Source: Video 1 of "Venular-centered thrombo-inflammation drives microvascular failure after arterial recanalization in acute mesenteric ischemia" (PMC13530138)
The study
The authors clamp the superior mesenteric artery of anaesthetised C57BL/6J mice for 60 min, remove the clamp and follow the vessels for another 60 min. They use intravital fluorescence imaging of paired distal mesenteric arterioles and venules; sham mice have the laparotomy without the clamp.

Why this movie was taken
It is one of four movies showing blood cells in these vessels. The file carries no label for time point or treatment, so it is unsure whether it was taken before clamping, during clamping, after clamp removal or in a sham mouse. It is a single greyscale channel, probably rhodamine 6G, injected intravenously to label platelets and leukocytes. One field, 51 frames; the paper describes 10 s recordings, but no clock is printed. Scale bar 100 µm. Arterioles studied were about 50–100 µm wide and venules about 100–300 µm; the vessels are not labelled in the frames.

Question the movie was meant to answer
How do labelled blood cells behave in the two kinds of vessel: do they move, stay in place or gather, and where?

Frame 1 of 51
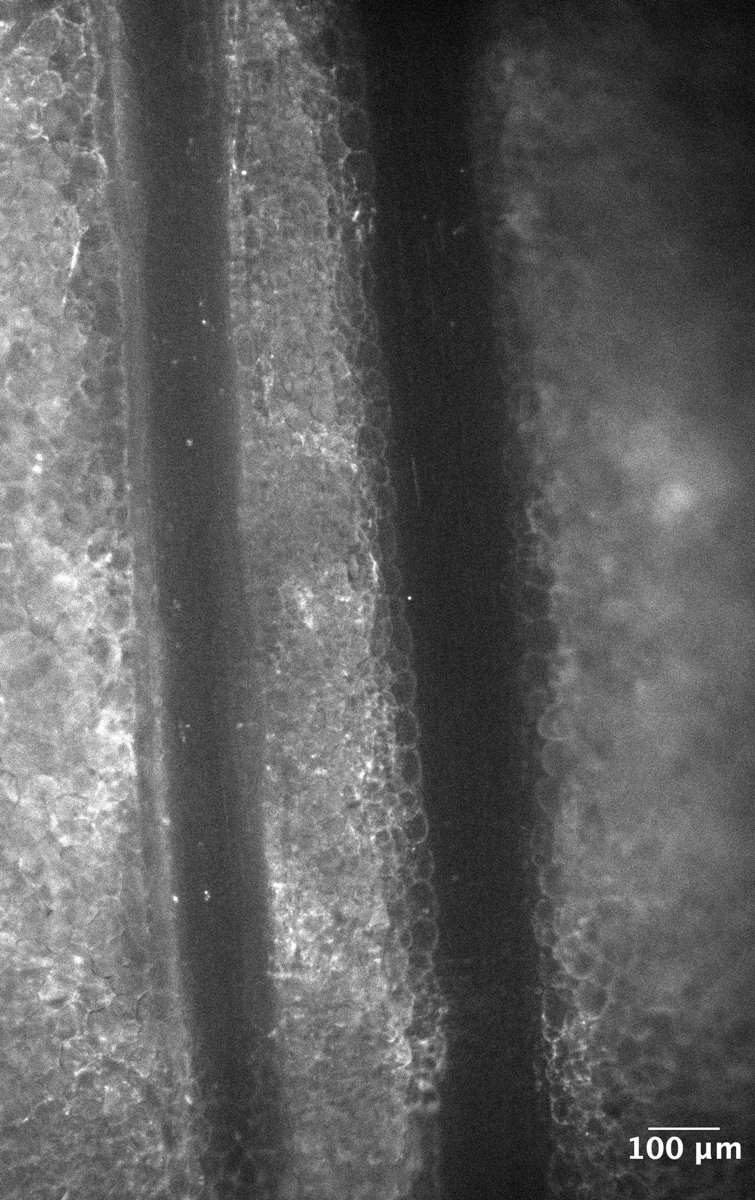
An arteriole and a venule run side by side through mesenteric fat, the paired route that carries blood to the gut wall and drains it. The narrower vessel, with a lumen of roughly 120 µm, is probably the arteriole: a pale band runs along its wall and fine crosswise ribs mark the wall facing its neighbour, as expected of smooth-muscle cells wrapped around it. The wider, thin-walled one, about 170 µm across, is probably the venule. Adipocytes line both, their thin cytoplasm showing as rims around unstained lipid droplets. If the dye is rhodamine 6G, it collects in mitochondria, so platelets and leukocytes glow while red cells stay dark and fill both lumens with shadow.

Normally, arteriolar flow is fast and few cells touch the wall, whereas leukocytes roll and stick mainly in venules. Ischemia and reperfusion can activate endothelium and platelets; the experiment asks where cells then gather.

Here neither lumen holds a large labelled aggregate. The presumed arteriole contains scattered compact spots, some in small groups and some at the wall; their sharp outlines suggest cells or small platelet clusters that are slow or attached. The presumed venule holds both kinds: faint streaks along its axis suggest cells moving during the exposure, so blood is probably flowing, while a few faint compact spots may be cells slowed at the wall. One frame cannot confirm adhesion, flow direction or treatment stage.

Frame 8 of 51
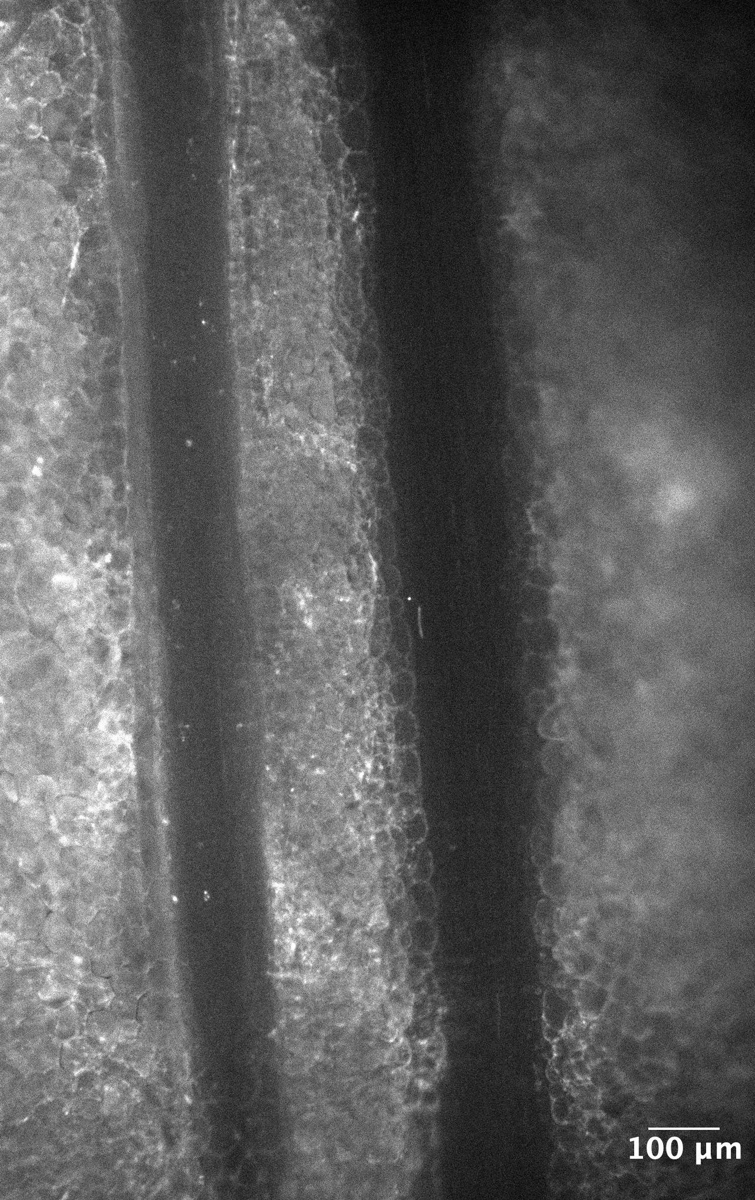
The presumed venule carries two populations of labelled cells, which strengthens the earlier suspicion of flow. Close to its arteriole-facing wall, one cell leaves a streak that advances about 75–160 µm per frame from frame 4. If 51 frames span 10 s, that averages roughly 0.6 mm/s, so the cell is probably carried freely in plasma. Other cells of leukocyte size stay compact and creep the same way: one moves only about 6 µm per frame (some 30 µm/s), another near the opposite wall about 14 µm per frame from frames 3 to 7 (some 70 µm/s). These are probably rolling leukocytes held back by brief selectin bonds; in unstimulated mouse mesenteric veins, rolling averaged about 60 µm/s [PMC3919751].

In the presumed arteriole, the older compact spots, including the small group, keep their places, so they are held stationary, probably as attached platelets or leukocytes, although some could lie in the overlying wall. Upstream of them, a faint spot appears at frame 6 and creeps about 23 µm against the venular direction by frame 8, so one cell there is tethered but moving. Faint, changing streaks suggest blood is passing too. No group visibly grows. One spot at the venular wall also stays fixed, but a camera defect could look the same.

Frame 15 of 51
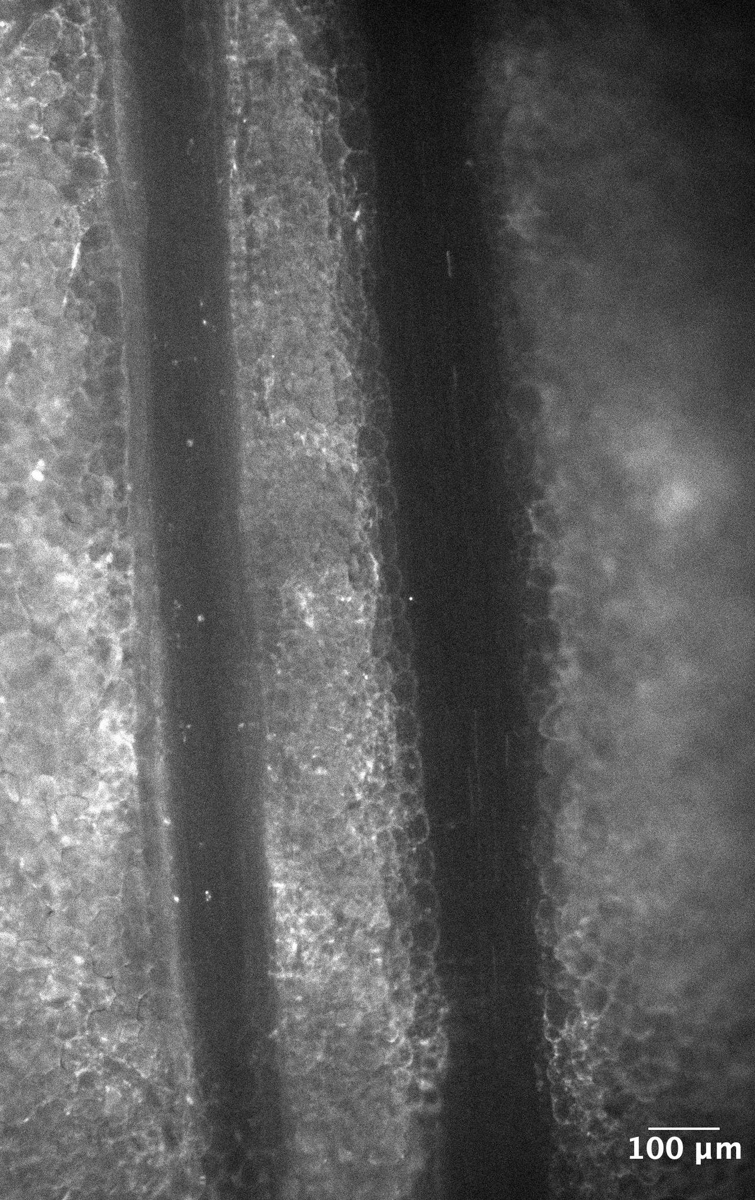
Blood drains through the presumed venule while some leukocytes probably roll on its wall. One freely carried cell covers about 125–155 µm per frame and the fast wall-side cell about 90–130 µm through frame 13, or roughly 0.5–0.75 mm/s if 51 frames last 10 s. They pass without visible arrest. Two compact cells move far more slowly in the same direction: the one on the arteriole-facing side advances only about 4 µm per frame (some 20 µm/s), while one near the opposite wall averages about 16 µm per frame (some 80 µm/s) in uneven hops. Stop-start motion at these speeds suits selectin-mediated rolling, though no selectin is shown.

In the presumed arteriole, the faint creeping cell continues the opposite way at about 10 µm per frame until frame 14 and is gone in frame 15. A brighter labelled cell or small platelet cluster appears at frame 13 and creeps in the same direction at about 1–11 µm per frame, with smaller spots edging along nearer the wall. Repeated brief tethering to endothelium, perhaps by P-selectin or von Willebrand factor, would explain this, though neither is shown. The opposing directions support the arteriole–venule assignment. Older spots stay fixed, with no clear growth.

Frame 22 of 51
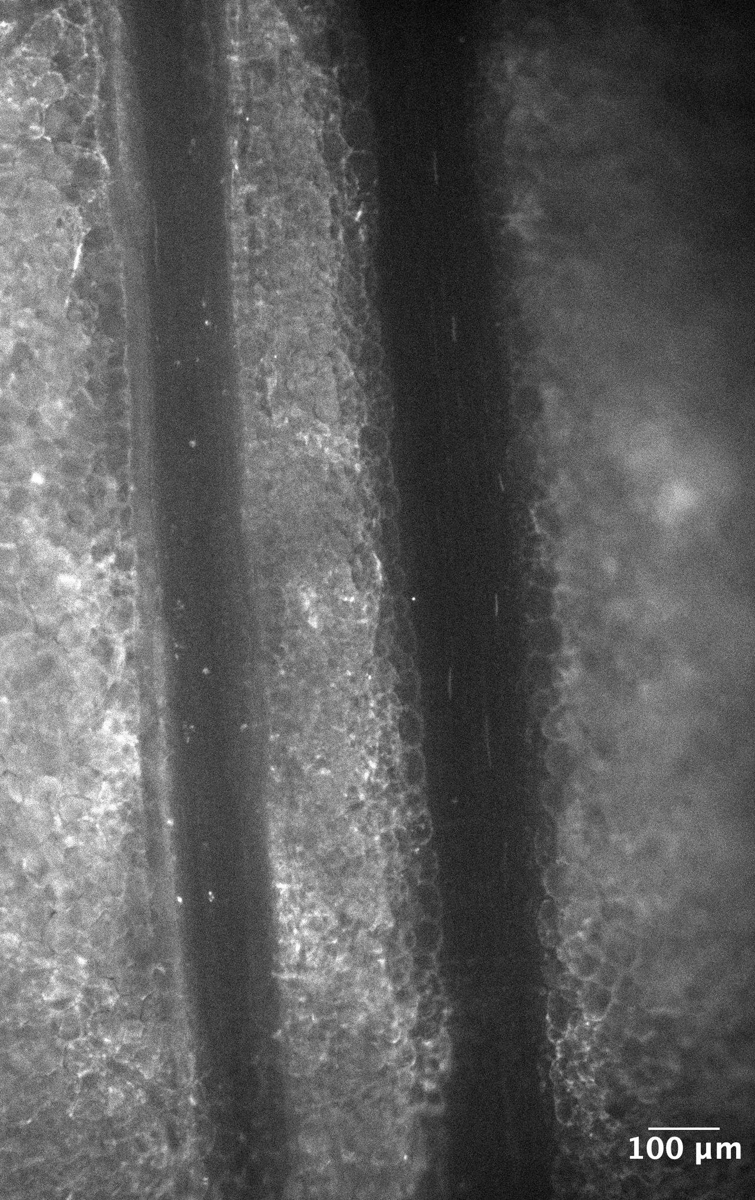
Labelled cells keep tethering in both vessels. The creeping cell or small platelet cluster in the presumed arteriole advances in stops and starts, about 75 µm against the direction of venular flow, barely moving between some frames but jumping roughly 35 µm between frames 19 and 20. Bonds that hold and release under shear would produce this, although pulsing flow could contribute. Smaller spots nearer the wall also edge along by roughly 15–30 µm, while the older attached spots stay put. The cell passes without visibly joining a group.

In the presumed venule, the slow cell on the arteriole-facing side continues at about 5 µm per frame (some 25–30 µm/s if 51 frames span 10 s), as expected of a rolling leukocyte, and another compact cell near the opposite wall moves only about 4 µm per frame from frame 18. Faster cells pass them in separate lanes. Those followed cover about 100–110 µm from frame 20 to 21, then about 150–165 µm to frame 22. One cell's streak also shortens during the slower step, so flow itself probably fluctuates, perhaps with heartbeat or breathing.

The fixed venular-wall spot shifts slightly with the tissue, making a camera defect less likely. Neither vessel shows clear aggregate growth.

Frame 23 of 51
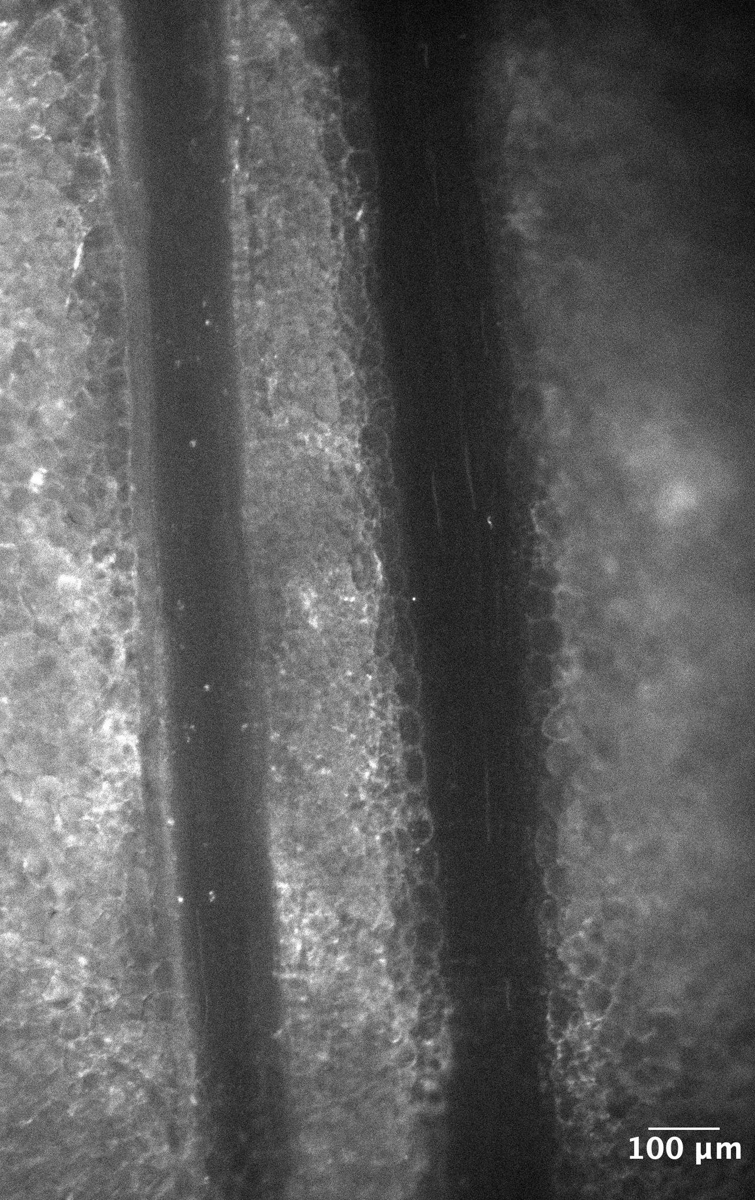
Drainage through the presumed venule continues, without a consistent speed-up. One cell followed over several frames advances about 160 µm downstream, much as in the previous step, and another about 120 µm compared with 150 µm before; both leave shorter streaks. A different streak, if it is the same cell, advances about 260 µm, and other streaks reach roughly 65–90 µm, so cells in faster lanes probably coexist with slower ones. The compact, barely streaked object toward the wall farther from the arteriole is one of the followed travelling cells, caught during a slow part of its motion, so it has not arrested.

The slow cell on the arteriole-facing side of the venule hops about 20 µm, compared with about 5 µm in most earlier frames. Release and recapture of wall bonds would explain this in a rolling leukocyte.

In the presumed arteriole, a faint wall-side streak of about 165 µm strengthens the evidence that blood still passes the attached spots. The creeping cell or cluster jumps about 23 µm further against venular flow while its older neighbours hold still. Stronger shear could have helped break its tethers, but that is a guess. No group grows.

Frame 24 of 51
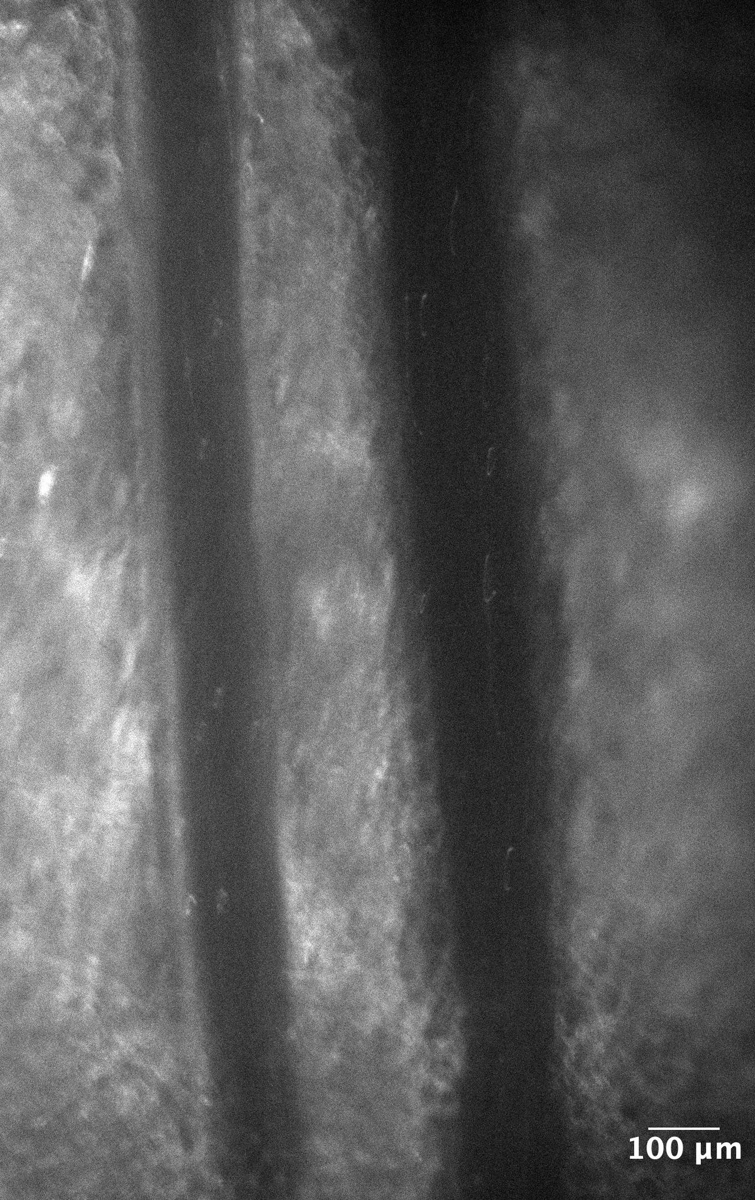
The whole mesentery shifts sideways by roughly 12 µm from the previous frame. A gut contraction or a body movement is a likely cause; regular breathing fits less well, because no similar jump occurred in the preceding 23 frames (about 4.5 s if 51 frames span 10 s). Both vessels and the surrounding fat move together and smear, with no clear change in lumen width, so this is not vasoconstriction.

The motion offers a useful test of attachment: the older spots in the presumed arteriole shift with its wall and smear into similar short hooks, so they are anchored to the vessel or lie in overlying tissue. The fixed venular-wall spot smears too, further weakening the camera-defect explanation. The smear hides any small step by the creeping arteriolar cell and by the slow, probably rolling, venular cell; dimmer spots here do not mean detachment.

In the presumed venule, the compact cell noted in frame 23 moves about 85 µm further along the flow, less than its 120 µm in the previous step. Flow may therefore have slowed, but hooked streak ends show that tissue motion distorts these positions and lengths.

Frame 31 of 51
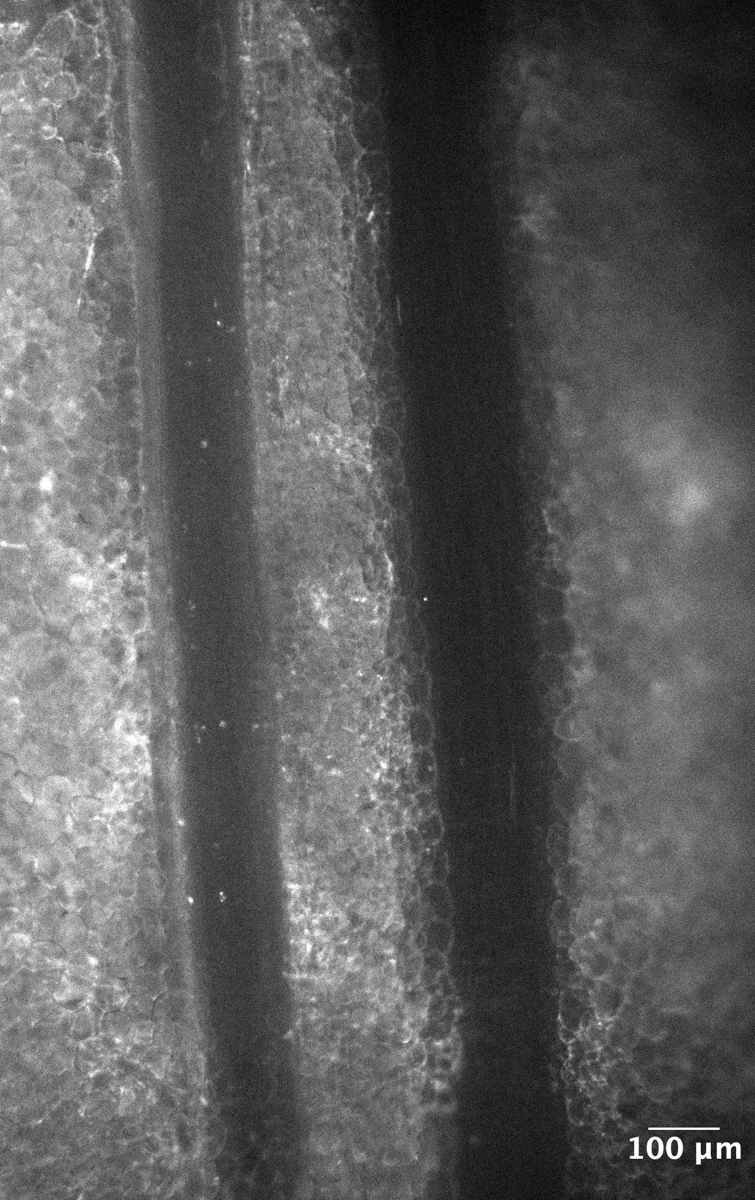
The mesentery sharpens by frame 27 but does not return: it rests about 16 µm to the side of its frame-23 position. The attached spots in the presumed arteriole reappear in the same places along its wall, so the movement dislodged none that can be followed, and their dimming in frame 24 was smear. Lumen widths look unchanged.

The creeping cell or small platelet cluster stayed tethered too. It advances about 28 µm between frames 27 and 31, still against venular flow, mostly before frame 29. That uneven slowing suits bonds forming and breaking at the endothelium. It lies level with attached neighbours but remains separate. A second, fainter cell appears farther upstream at frame 30 and begins creeping the same way.

In the presumed venule, two compact cells also outlast the movement and creep downstream. The earlier one almost stops between frames 27 and 30, and another, entering from upstream, covers about 8–11 µm per frame from 27 to 31 (some 40–55 µm/s if 51 frames span 10 s). Both are probably rolling leukocytes. A freely carried cell followed since before the motion covers about 115–130 µm per frame from 24 to 27, up from 85 µm, so flow probably slowed briefly and recovered.

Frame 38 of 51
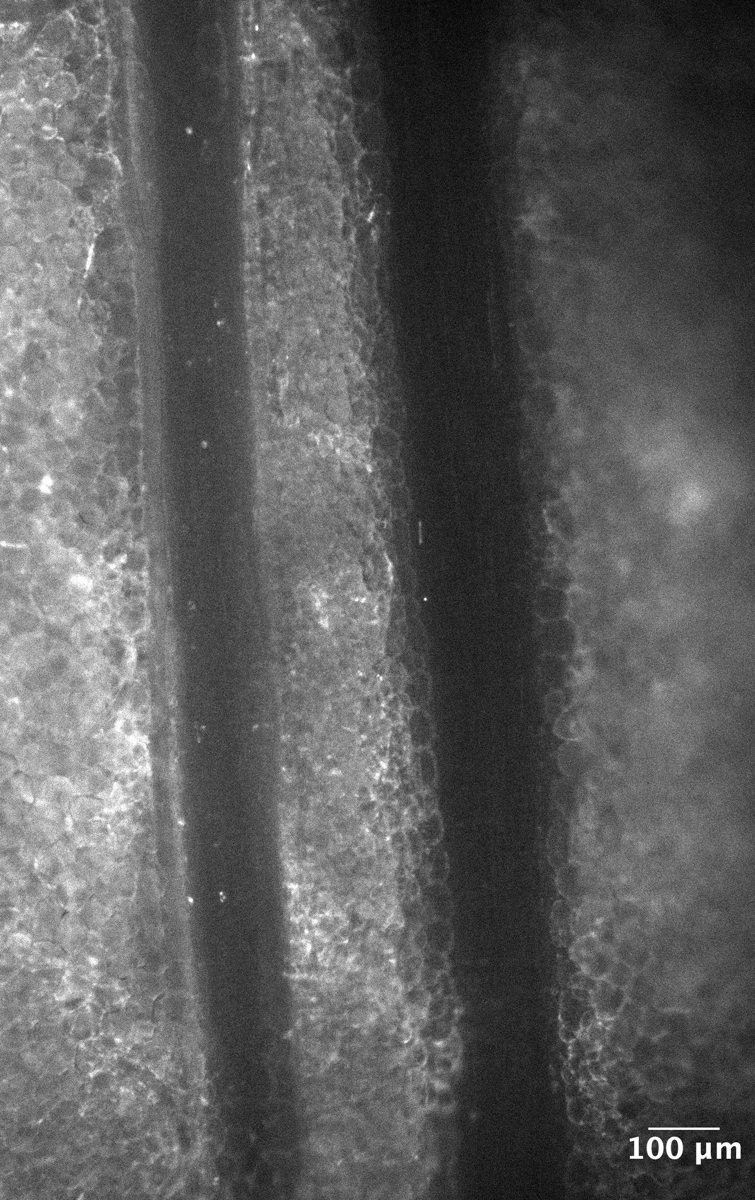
Two tethered cells in the presumed arteriole are lost together. The long-followed cell or small platelet cluster creeps about 15 µm more against venular flow by frame 35, roughly 5 µm per frame, and the fainter one upstream covers a similar distance; both are gone in frame 36. They probably broke their last tethers and were carried off, perhaps by a surge of shear. Older attached spots stay in focus, so tissue motion is unlikely, although a move out of the focal plane remains possible. Neither seeded a visible aggregate. New compact spots appear upstream, a faint one at frame 37 and a bright one in frame 38.

In the presumed venule, one probable rolling leukocyte hops about 20 µm per frame to frame 33 and cannot be followed afterwards; another creeps about 5 µm per frame throughout. A freely carried wall-side cell passes the fixed wall spot at about 110–140 µm per frame. Its streak is only about 30 µm long, whereas some cells farther into the lumen leave streaks of about 120 µm, as expected where wall drag slows plasma.

Two cells move in single file beside the arteriole wall at about 12 µm per frame, in the venular direction, probably inside a small vessel in the fat.

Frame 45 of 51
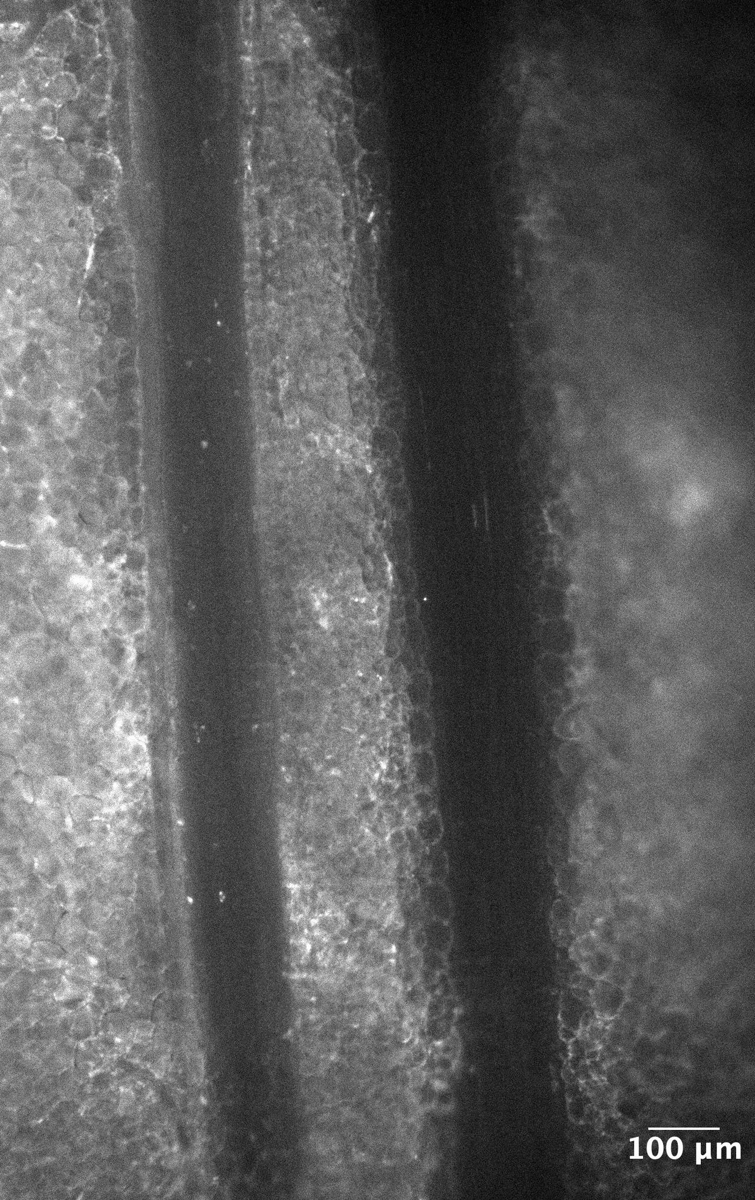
Labelled cells or small platelet clusters keep attaching briefly to the presumed arteriole without building a clot. The bright upstream spot first seen in frame 38 was indeed held: it moves only about 5–10 µm against venular flow through frame 40, then is gone by frame 41. A fainter cell farther downstream hops about 35 µm between frames 39 and 40, then creeps on until frame 42. A third spot sits much farther downstream in frames 42 to 44, advancing about 6 µm per frame, and is gone by frame 45. It could be the first cell caught again or a different one. If 51 frames span 10 s, each bright spot pauses for only about half a second, so the bonds are probably weak, although loss of focus could also hide a cell. The older attached neighbours persist, and none visibly grows.

In the presumed venule, a compact leukocyte-sized cell keeps creeping downstream, about 55 µm from frame 39 to 45 with a hop of about 20 µm between 42 and 43, as expected of rolling. Another slow cell moves with it on the arteriole-facing side. The freely carried wall-side cell covers about 95–165 µm per frame, and two neighbouring cells farther into the lumen advance about 170–210 µm between frames 44 and 45. Drainage therefore continues while some cells roll.

